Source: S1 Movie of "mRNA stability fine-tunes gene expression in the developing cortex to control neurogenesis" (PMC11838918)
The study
The authors measure RNA half-lives in embryonic mouse cortex and conditionally delete Cnot3, a component of the CCR4-NOT deadenylase complex, with Emx1-Cre to test what it does in neural progenitors and their progeny.

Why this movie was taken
It is an example from a live imaging assay of single progenitors. Cortices from embryonic day 12.5 embryos (control, conditional heterozygous or knockout; the genotype of this cell is not stated) were dissociated, plated on poly-D-lysine-coated glass and imaged by DIC (grey) every 10 min for about 20 h. The cells were then fixed and stained for SOX2 (radial glia), TBR2 (intermediate progenitors) and TUJ1 (neurons). Single panel; printed clock in hr:min, from 00:00; arrows mark cells of interest. The end image, labelled "20:10 + IF", overlays immunofluorescence; which colour is which marker is not stated. The scale bar length is not given for the movie (10 µm in the related figure).

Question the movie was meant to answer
What does the marked cell do over about 20 h, and what can be said about cell identity from the staining at the end?

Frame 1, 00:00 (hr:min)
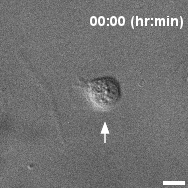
At embryonic day 12.5 the cortex is built mainly by radial glia, SOX2-positive progenitors that span the ventricular wall and divide at its inner surface. Each division can renew the progenitor, produce a TBR2-positive intermediate progenitor, or produce a neuron that switches on TUJ1. CCR4-NOT shortens mRNA poly(A) tails and so speeds transcript decay. Losing its subunit CNOT3 could therefore upset how long a progenitor takes to divide, which daughters it makes, or whether they survive. The assay tests this by following one cell and then staining whatever it leaves behind. Dissociation has stripped away the cell's neighbours, apical junctions and ventricular niche, so what it does here reflects mostly intrinsic programmes plus the culture medium.

The marked cell sits alone, attached to the poly-D-lysine, and appears intact and not dividing. Its soma is a compact teardrop, about 15 µm across if the bar is 10 µm, drawn out on one side into a short, faint process that is either newly extended or a remnant of its former radial fibre. The cytoplasm is granular, with no cleavage furrow, condensed chromosome plate or blebbing. Interphase is likely, but DIC shape alone cannot tell a radial glial cell from an intermediate progenitor or young neuron, nor reveal genotype.

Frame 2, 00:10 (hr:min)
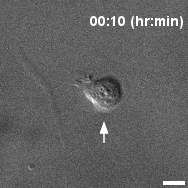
The cell is alive and actively remodelling its leading side. Within ten minutes, the faint process has become a small fan of ruffles and finger-like extensions where the soma tapers, while the opposite side stays smooth and round. Protrusion this fast and this local is probably driven by actin polymerising at the membrane, with Rac- and Cdc42-type signalling keeping it to one pole, as in other spreading or migrating cells. Somewhat sharper focus at that edge may exaggerate the change, but the new folds beside the process were not there before. This favours a motile process over the inert remnant of a radial fibre considered earlier, though the cell could be regrowing from such a stump.

The soma has barely moved, so the cell is probing the substrate rather than migrating. It shows no mitotic rounding or furrow. Progenitors and young neurons both make such protrusions, so identity remains open.

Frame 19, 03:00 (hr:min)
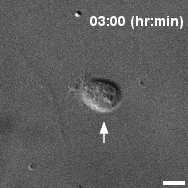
The cell keeps probing from the same pole for nearly three hours without turning any protrusion into a lasting process. It repeatedly builds and loses protrusions there: a thick finger stands up at 00:30 and is replaced by short projections by 00:40, the pole is almost bare at 01:00, several thin filaments fan out by 01:20, and a second thick finger appears around 01:30–02:00. That one also goes, leaving short, ragged projections by 03:00. Repeated extension and withdrawal within 10 to 30 minutes supports the motile reading over an inert fibre stump. Actin is probably building these projections, but adhesion to the poly-D-lysine or microtubule entry may be too weak to stabilise them. The persistent site suggests that the cell retains an internal polarity despite losing its niche.

Meanwhile the soma fills out toward the active pole, changing from teardrop to oval with little net movement, so cytoplasm is probably redistributing as the cell spreads locally. It shows no mitotic rounding or furrow. In mouse neocortex at this age the cell cycle averages about 12 hours (PMC2384163), so three hours without division does not argue against a progenitor.

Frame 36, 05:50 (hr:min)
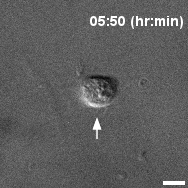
The cell loosens its single-pole bias and its soma swings between oval and round, still without committing to a process. It stays oval until 04:40, draws in to a nearly circular outline at 04:50, bulges again toward the old pole at 05:00–05:10, rounds once more at 05:20, and is slightly oval at 05:30–05:50. Fine projections still come and go on the original side, but others appear on other flanks, for example at 03:40, 04:00, 04:30 and 05:00–05:20. This weakens the earlier inference of a persistent internal polarity: actin-based probing now seems possible around much of the perimeter. Cortical tension and adhesion are probably close to balance, so small shifts pull the spread region in or let it out again; some thin projections could be retraction fibres.

Rounding can precede mitosis, but here it reverses within 10 minutes, and no chromosome plate or furrow follows. The brief internal bands at 04:50 are gone by 05:20 and could reflect focus or organelle arrangement. One intact, non-blebbing cell remains, so weak adhesion or ordinary shape fluctuation explains these swings best.

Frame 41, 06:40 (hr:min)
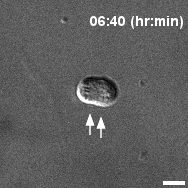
The cell enters division, which makes it a cycling progenitor (radial glial or intermediate) and not a postmitotic neuron. Fine projections persist until 06:10, then disappear as the cell becomes a smooth, sharply bounded sphere by 06:20 to 06:30. Within the next ten minutes it elongates into a capsule with a shallow waist on one flank, and the authors now mark two prospective daughters. This sequence fits mitotic rounding, then anaphase elongation and early furrowing. Underneath, cortical actomyosin and osmotic pressure probably round the cell, before the separating spindle poles and a RhoA-driven contractile ring reshape it.

The two halves look similar in size, but cytokinesis is incomplete, and DIC does not resolve the chromosomes; the bands near one pole are ambiguous. Unlike the earlier swings in shape, this rounding comes with loss of the projections and leads straight into elongation, so it is the only rounding that can be tied to mitosis. Equal size would not show equal fate.

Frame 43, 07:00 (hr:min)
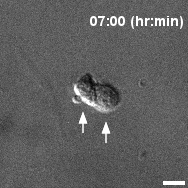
The progenitor is splitting into two daughters, confirming the division inferred from its elongation. By 06:50 the waist has become an indentation on both flanks, and by 07:00 a cleft on one side and a dark line between the halves mark a probable new cell boundary. A RhoA-driven actomyosin ring closing over the central spindle would produce this within 20 minutes. The daughters stay pressed together, and DIC cannot show whether a midbody bridge still joins them, so abscission remains unproven.

The opposite notch smooths out as the pair loses its spherical outlines, probably because mitotic cortical tension is relaxing and the daughters are adhering to each other and the substrate. One daughter now looks somewhat smaller and more angular, with a small round bulge on its outer side. The bulge could be a polar bleb releasing pressure, as in other dividing cells, attached debris, or early damage; one frame cannot decide. Neither this nor the size difference, which may partly reflect tilt, reveals fate.

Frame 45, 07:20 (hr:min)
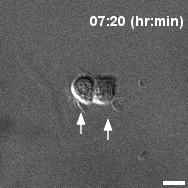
The daughters complete their visible separation and leave the mitotic state, each resuming interphase-like probing while still pressed against its sister. By 07:10 both are rounded, with notches at both ends of a continuous boundary, and fine projections reach out from their outer sides. By 07:20 those projections have changed position, and each daughter has a thin filament angled toward the substrate. Falling Cdk1 activity probably lets cortical tension relax and actin return to protrusions and adhesions, although some filaments could be retraction fibres. The pair also pivots slightly, so its attachment remains loose.

The daughters now look nearly equal, so the size difference at 07:00 was probably transient shape or tilt. The bulge is gone by 07:10, arguing against progressive damage; it could have been a resorbed bleb or debris that detached. The squared outline of one daughter at 07:20 may be partly compression. Contact could reflect cadherin adhesion or an uncut midbody bridge, and both fates remain open.

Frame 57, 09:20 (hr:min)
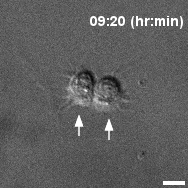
Both daughters survive into interphase and shift from loose probing to spreading on the substrate, mostly in the last 40 minutes. Until 08:20 they remain compact and smooth-edged, pivoting against each other while short projections come and go. A curved ruffle then sweeps out from one daughter at 08:40, and its sister throws out a longer thin projection, over 10 µm (if the bar is 10 µm), at 08:50 and another from a different place at 09:00. By 09:20 both carry fine, radiating projections and a thin, ragged skirt along one side. Their edges lose the steep relief of rounded cells, as expected if they are flattening, though focus may contribute.

Falling cortical tension and stronger adhesion probably let Arp2/3- and formin-built actin push the margin outward. The cleft between the somata is deeper, but the daughters still touch at their bases, so a midbody bridge or cadherin adhesion remains possible. The line crossing one daughter at 08:40 is gone by 09:00, so it was probably a membrane fold and not another furrow.

Neither daughter forms a dominant neurite, and their similar behaviour does not establish a shared fate.

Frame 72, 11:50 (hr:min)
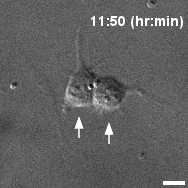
Both daughters now break symmetry, each favouring a prominent process, though neither becomes simple or stable in shape. One daughter raises a process by 09:50 and keeps it through 11:50, when it spans about 16 µm if the bar is 10 µm and rises from a tapered, cone-like base roughly at right angles to the line joining the pair; it also puts out a thinner one from the opposite corner by 11:10. Its sister tests two processes at 09:30, loses one, fans out at 10:40, and settles on outgrowth from the side facing away from the first daughter. That outgrowth splits into two thin arms, the longer about 20 µm, at 11:40 and is a short curve again at 11:50. Two hours of persistence in the first daughter, unlike the mother's transient fingers, could mean microtubules have entered the actin-built projection; its sister's rapid reshaping looks more like actin-led probing.

The somata flatten and press along a straighter boundary, so contact persists, perhaps through cadherins. Small refractile bodies sit at this boundary from 09:30 and shift along it; they could be vesicles, a midbody remnant or debris.

The processes resemble early neurites, but radial glia and intermediate progenitors also extend such processes in culture, so similar polarisation does not make either daughter a neuron.

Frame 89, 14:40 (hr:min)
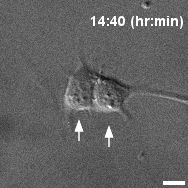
The daughters' early symmetry breaking proves reversible, and by 14:40 they differ sharply in shape. Until 14:10 both probe from several corners: one adds thin processes beside its main one, while its sister alternates between two sites, sending a curved outer process of about 20 µm (if the bar is 10 µm) at 12:00–12:10, a lower one at 13:00, and both by 13:40. Then the first daughter withdraws most of its corner processes and, by 14:40, its long one is a short taper. Its long process was therefore not lastingly stabilised.

The sister goes from a short, faint fork at 14:10 to a thread at least 25 µm long, leaving the field, at 14:20. That is over 100 µm per hour, far faster than cultured neurons that reach tens of micrometres in their first day (PMC12385866). At 14:30–14:40 the thread is smooth and becomes more prominent away from this daughter. Both features favour a neighbour's process arriving from outside the field and meeting the daughter's own outgrowth, although a very fast filopodium or a thread coming into focus remains possible. The pair's shared outer margin also straightens, suggesting tension along it.

The somata remain flattened and joined, with no mitotic rounding. A long process resembles a neurite, but radial fibres can too, and this one may not belong to the daughter, so staining must decide identity.

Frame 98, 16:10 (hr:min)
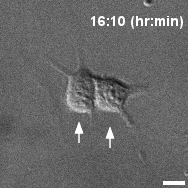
The daughters' divergence does not last: the long process meeting one of them disappears, and both cells return to multipolar probing. That process persists through 15:40, then fades within about 30 minutes to a thin thread with a small fan at the daughter's corner, and by 16:10 only a forked stub under 10 µm (if the bar is 10 µm) remains. From 14:40 to 15:40 it is consistently more prominent toward the field edge than at its base on the daughter, and at 15:00–15:20 it swells strongly there. A process owned by the daughter would usually taper the other way, so a neighbour's process or growth cone that touched the cell and then withdrew is probable; a large growth cone of the daughter's own is the alternative. Loss of contact or adhesion, with actomyosin contraction, could end either one.

The same daughter's second process, clearly its own, reaches roughly 20 µm by 15:00, shortens by 15:20, regrows by 15:50, then ends short and blunt. Its sister regrows its main process to about 16 µm by 15:30 and shortens it again by 16:10, while a thinner one comes from a neighbouring corner. Such reversals show that length is no commitment to an axon, and they give no clue to fate. The somata stay joined, without mitotic rounding.

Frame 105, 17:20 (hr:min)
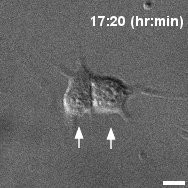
A long thread returns to the corner where the earlier one was lost. The fork is nearly gone at 16:20, yet by 16:30 a thin process at least 25 µm long (if the bar is 10 µm) leaves the field close to where the previous one did. It then weakens: at 17:10 a stub of about 10 µm ends in a small dense tip with only a faint thread beyond it, and the thread is still faint at 17:20. Reappearance within ten minutes exceeds typical sustained neurite growth, so a neighbour's process meeting the cell again, a filopodium-like extension along an earlier track, or a thread returning to focus are all more likely than a regrown neurite. The separate stub and thread at 17:10 suggest that the daughter's own protrusion is short and touches a fibre from elsewhere. Other fibres crossing the nearby field edge show that neighbours are within reach. The same daughter's second process reaches about 20 µm by 16:40, then shrinks to a stub.

Its sister instead spreads, drawing its outer end into a peak with two short processes and pushing a ragged skirt from its opposite edge, probably Arp2/3-driven actin. The somata stay joined, without mitotic rounding; this renewed asymmetry still does not reveal fate.

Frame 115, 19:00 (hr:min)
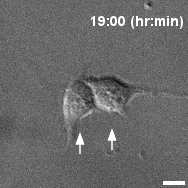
The daughter without the long process reverses its polarity. Its outgrowth moves from the peak at one end to the opposite corner, where the ragged skirt had been. From 18:10 that corner gradually draws out into a tapered process, about 10 µm long by 19:00 if the bar is 10 µm. The old peak keeps a thin process until 18:40 and loses it by 19:00, so the new process grows before the old one goes. Actin and adhesion have probably strengthened at the new site; redirection of microtubules and membrane is possible but not shown. Its soma bends into a crescent, suggesting tension between anchored points.

Its sister's link to the long thread is intermittent. A small fan of spikes works at its corner at 17:30–17:40 with only a thin thread beyond. At 18:10 the middle of the thread cannot be seen, leaving a short stub at the cell and a faint trace at the field edge; a ragged tip appears at 18:20, a fork at 18:30–18:40, and a single line again by 18:50–19:00. An actively probing short protrusion that repeatedly meets a fibre from a neighbour fits this better than one stable neurite, though focus could hide a thin thread for a frame.

The somata stay joined, about twelve hours after cleavage, without rounding for another mitosis. That fits neurons or progenitors still in interphase.

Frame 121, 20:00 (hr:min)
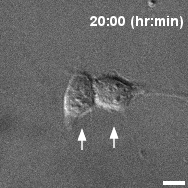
The daughters settle into unequal stability. One keeps its connection to the long process throughout the hour, while its sister keeps probing from the corner it recently adopted. The long process now leaves the field from a cone-like base and is visible along its length in every frame of the hour, unlike its broken appearance before. A small bright knot sits where base and thread meet at 19:30–19:50, which could be the daughter's own tip in contact with a neighbour's fibre, or a branch point on a single process; adhesion beyond the field probably holds it taut.

The sister's process shortens by 19:10, re-extends at a new angle by 19:20–19:30, shrinks, lengthens again at 19:50 and ends as a stub of about 6 µm (if the bar is 10 µm). The site persists but the process does not, so actin turnover suffices and lasting microtubule support is not needed to explain it. Its soma relaxes from a crescent to a fuller half-oval, consistent with reduced pulling.

Both cells remain flattened, joined and non-blebbing about 13 hours after cleavage, with no second mitotic rounding. Both therefore survive almost to the end of DIC imaging. In this tissue at this age the cycle averages about 12 hours (PMC2384163) and could be longer in culture, so progenitors late in their cycle remain possible. Staining must settle identity.

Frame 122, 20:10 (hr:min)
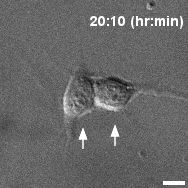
The daughters keep the same unequal arrangement into what is probably the last live time point, and only their protrusions change. The daughter without the long process re-extends from the same corner: its roughly 6 µm stub becomes a faint, tapering process of about 12 µm (if the bar is 10 µm). Regrowth this quick fits actin-driven probing from a persistent site, and one more extension does not show stabilisation.

Its sister keeps the long process. The soma margin beneath the process base sharpens into a taut, concave edge and the soma looks slightly more compact, perhaps because the process is under tension and anchored beyond the field; a small focus change could contribute.

Both cells remain joined, intact and without mitotic rounding about 13 hours after cleavage. The movie therefore shows one division and two surviving daughters, whose shapes do not reveal identity. SOX2, TBR2 and TUJ1 staining must now test whether their fates match or differ.

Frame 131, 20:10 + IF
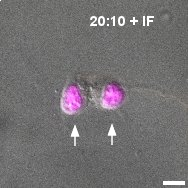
Both daughters carry the same nuclear label, probably SOX2, so at this end point they look like two radial glia: one progenitor, one division, a symmetric, self-renewing pair. The signal fills each nucleus at nearly equal strength, as expected for a transcription factor, and neither nucleus shows a second nuclear label above background. The study's companion movie of a neurogenic division helps decode it, if the channels are displayed alike. There, both daughters lack this label and instead have a different nuclear label inside a strongly labelled soma, which fits TUJ1 in the cytoplasm with TBR2 lingering in newborn neurons, while neighbours without soma label carry the label seen here. A label absent from those two nuclei is not a general DNA stain, and it is more likely SOX2 than TBR2. The authors' channel key would still be needed to prove this.

Neither soma shows the soma-wide TUJ1-like signal of those neurons. A faint tint does run along the long process, and it strengthens away from the daughter toward the field edge. This could be a neuron's neurite reaching in from outside, which would fit the sudden arrivals and losses of that process, or simply background.

Both nuclei are intact, without fragmentation or mitotic condensation. The apparent retreat of the somata and the gap between them probably reflect fixation and permeabilisation, not live separation. Matching nuclei despite unequal processes show that shape did not predict fate, and genotype stays unknown.

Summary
Embryonic cortical progenitors build the cortex by dividing to renew themselves or produce intermediate progenitors or neurons; CCR4-NOT, through mRNA decay, may influence timing, fate and survival. This isolated cell first probes the substrate from one pole (00:10–03:00), then swings between oval and round with projections on several sides until 06:10. It forms a smooth sphere by 06:20–06:30, elongates at 06:40, and cleaves by 07:00–07:10. Mitotic spindle separation and a contractile ring probably drive this sequence, although DIC resolves neither.

Both daughters resume probing by 07:20, spread by 09:20, and extend prominent processes by 09:50–11:50. These outgrowths remain changeable. A long thread joins one daughter at 14:20, is lost by 16:10, returns at 16:30, breaks up around 18:10 and is present at the end; it may belong partly to a neighbour. Its sister shifts outgrowth to another corner by 19:00. Actin remodelling probably underlies most of these changes. The daughters survive in contact until 20:10 without dividing again. After fixation, both nuclei carry the same label at similar strength.

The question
The movie answers the behaviour part clearly and the identity part with good but not complete support. The marked cell divides once, leaving two daughters that survive for about 13 hours: 06:40–07:20 show division, and subsequent frames through 20:10 show survival. Division establishes that the mother was cycling, not postmitotic. No second division in 13 hours is compatible with progenitors, since the cycle at this age averages about 12 hours in the tissue (PMC2384163).

In the 20:10 + IF image, both nuclei share one nuclear label, without a second nuclear label or TUJ1-like soma signal. In the companion movie of a neurogenic division, both daughters lack this label and show soma signal with a different nuclear label, probably TUJ1 and TBR2. The shared label is therefore most likely SOX2, making this a symmetric division into two radial glia-like progenitors. Without the channel key, TBR2 cannot be fully excluded. One cell of unknown genotype cannot reveal CNOT3's effect.

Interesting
1. The long thread may not be the daughter's own. It crosses at least 25 µm within ten minutes, twice; it is more prominent toward the field edge at 14:30–15:40; it breaks mid-length at 18:10; and its faint stain strengthens away from the cell. A neuron outside the field touching a progenitor would explain this. Confidence is moderate, because focus changes and a fast filopodium are alternatives. A wider field with membrane labelling of single cells would test it.

2. The mother's soma rounds briefly at 04:50 and 05:20 but re-spreads each time, and only the rounding after 06:10 leads to division. The earlier episodes could be failed adhesion changes before mitosis or plain shape fluctuation. Confidence in a cell-cycle link is low. A FUCCI reporter, chromatin marker and adhesion reporter would time them against mitotic entry.

3. The sisters stayed in contact for about 13 hours, despite no visible niche, and ended with the same label. Cadherin adhesion or delayed abscission could sustain this and permit signalling, perhaps Notch. Contact is clear; its cause and effect are not. Midbody imaging, cadherin blockade and separating sisters before staining would help distinguish them.

